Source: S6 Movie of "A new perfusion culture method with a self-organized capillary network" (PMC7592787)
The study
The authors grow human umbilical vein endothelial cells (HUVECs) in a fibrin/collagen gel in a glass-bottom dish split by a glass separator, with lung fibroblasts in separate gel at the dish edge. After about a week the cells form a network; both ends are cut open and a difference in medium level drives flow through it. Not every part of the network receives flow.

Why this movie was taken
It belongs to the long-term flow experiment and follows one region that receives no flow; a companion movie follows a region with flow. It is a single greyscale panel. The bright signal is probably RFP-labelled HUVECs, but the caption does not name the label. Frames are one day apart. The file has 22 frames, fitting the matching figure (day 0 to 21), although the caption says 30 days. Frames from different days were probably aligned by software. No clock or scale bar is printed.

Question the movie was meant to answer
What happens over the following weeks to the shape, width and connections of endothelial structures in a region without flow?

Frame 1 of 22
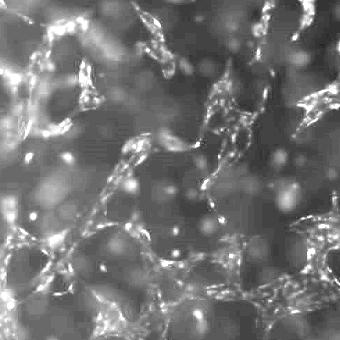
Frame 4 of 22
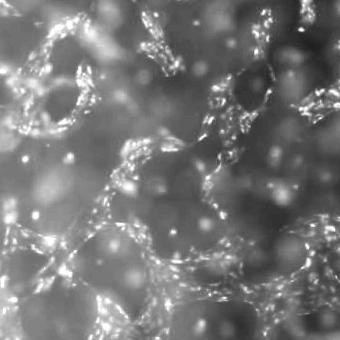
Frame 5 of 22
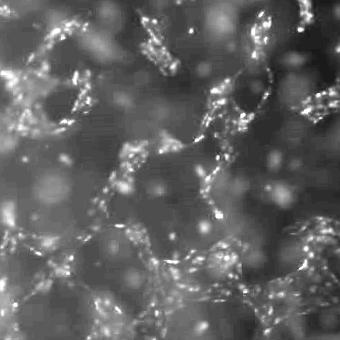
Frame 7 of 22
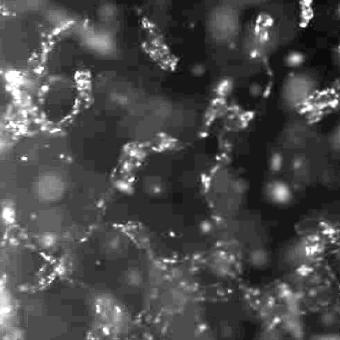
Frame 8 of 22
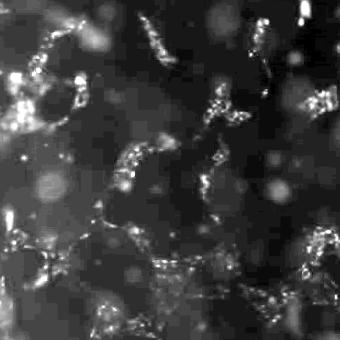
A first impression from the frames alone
Endothelial cells stay motile for three weeks but seem confined to tracks they occupied at day 0. Seen: links break and re-form repeatedly. The central segment's thread to the upper cluster is lost by frame 6, present in frames 11-16 and 19-20, and partly present in frame 22. The thread below the far upper segment returns in frames 16-18 and 20, and the side ring's outer wall is redrawn on nearly the same circle. I see no clear, lasting new branch into gel that was empty at day 0. Known: regressing vessels can leave basement membrane sleeves that guide regrowth, and endothelial cells form tunnels in gels by proteolysis. Inference: old tunnels or sleeves may act as rails, so without flow the network loses occupancy but keeps its map. The notes report some repeated paths; the wider claim is that almost all remodelling stays inside the original footprint.

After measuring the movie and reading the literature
Unperfused vessels shrink within their original map
In one gel region without flow, blood-vessel cells spent three weeks mostly on or beside the paths they held at the start, and one of two links checked seemed to vanish and return near its old route, but most of this is shrinkage in place and no guiding track was tested.

This movie follows endothelial vessels that receive no flow for three weeks. The first reader saw links break and re-form on old routes and proposed that old tunnels or basement membrane act as rails. The rail itself cannot be tested here: there is no matrix stain of this field, no z-stack, and no second usable non-flow field.

The spatial claim holds in a weaker form. After aligning frames on immobile dots, the early footprint widened by 3 px (about 10 µm) covers 30% of the field but holds 73% of later in-focus signal, against 25% for shifted footprints. Much of that is expected, because vessels that narrow and shorten in place cannot leave their footprint. The stricter test counts signal more than 5 px from anything in the previous three frames: 886 of 1741 pixels fall inside, where distance alone predicts 443, and this holds in 14 of 14 frames. Yet only 18 of 46 new components lie mostly inside and 19 lie outside. The bias drops to 1.6 at the strictest threshold, where the flow movie gives 1.5. So it is real in this field, far from "almost all", and not shown to be specific to vessels without flow.

Breaking and re-forming is supported for one of two links. The thread from the central segment was not lost at frame 6, is weakest in frames 7-10, which are partly dark or soft, and later lies about 14 µm off its early curve on a straighter line, more like tension than a fixed rail. The link below the far upper segment is strong in frames 5-8, near absent in 10-15, and back in 16, 18 and 20, its upper part within about 1-3 px of the old route; even this gap could be thinning below detection. A second early link there never returned. The ring's late strut was already there out of focus. One segment sent a temporary spur into gel without in-focus signal at day 0. No lasting new branch was identified, with modest sensitivity.

The source paper describes gradual degradation into cysts and empty collagen IV sheaths in non-flow regions, so the candidate rail is already in print; re-entry is not discussed in what I read. Guidance tunnels in gels are established, collagen IV tracks bridge islands in regressing mesentery, yet in cornea emptied sleeves were not reused. What remains is a modest, single-field case: regression in place plus a small re-entry bias of unknown cause.

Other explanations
1. Matrix rail guiding re-entry, about 20-25% as a real contributor. For: ratio 2.0 in 14 of 14 frames; 1 link near its old route; sheaths in the same condition. Against: 19 of 46 new components outside; thread moves 14 µm off its old curve; spur enters empty gel; a second early link never returned; ratio no higher than with flow at z>7. Untested: stain, tunnel imaging.
2. Links never broke, only thinned or left focus: about 75% for the thread, 50% for the upper link. For: the thread's weak frames are partly dark or soft; re-entered pixels had raised sub-threshold signal beforehand, inside and outside the footprint alike. Against: 0% of upper-link rows above z=1 in frames 14-15, which are not unusually soft, and its lower part retracts as a bead in 9-12.
3. Tension or shortest line between the same surviving ends, about 35% for the threads. For: straighter late thread and link. Against: does not explain the ring outline, which may simply persist.
4. Uneven focus or vessel depth making signal flicker at fixed places, giving a ratio above 1 anywhere, about 40% as a contributor. For: ratio 1.3-1.5 in the flow movie too. Against: larger in S6 at z 3 and 5.
5. Registration artefact, under 5%: misalignment lowers overlap, and unregistered frames gave a similar result.
6. Debris rather than motile cells in some of the speckle: TUNEL-positive bodies lie in non-flow vessels (Fig 3h). Not separable here.

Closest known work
Nearest for this system: PMC7592787 (source, opened): same field, gradual degradation, empty collagen IV sheaths; no re-entry or confinement analysis.
Nearest for the mechanism: PMC9441561 (opened), review: endothelial cells in 3D gels make matrix-free 'vascular guidance tunnels' by MT1-MMP proteolysis and then migrate and remodel in them independently of MT1-MMP (citing Stratman 2009b). Differs: active morphogenesis, not weeks of unperfused regression.
PMC3655287 (opened): rat mesentery; regression leaves endothelial islands bridged by collagen IV tracks, and islands fall in number on regrowth; cites Mancuso 2006 for tumour regrowth along sleeves. Differs: in vivo, restimulated, not tracked over time.
PMC6863948 (opened): cornea; after 30 days of regression empty sleeves were NOT reused. A counterexample.
Openings only, not opened: PMC6732425, PMC8484481.
What is left as new: only a measured re-entry bias in one unperfused in vitro field and one link returning near its old route.

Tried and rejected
First block-matching registration shifted early frames about 5 px vertically; replaced by dot tracking. A minimum-cost path detector for the thread did not separate it from control windows; replaced by fixed-path profiles with parallel offsets. Planted lines showed modest sensitivity to faint new branches. The list of lasting off-footprint components was not used as a branch count, because it mixes debris, refocused material and edges. The flow movie did not work as a clean negative control: it shows the bias too. Two searches for sleeve-guided tumour regrowth did not return the primary paper.

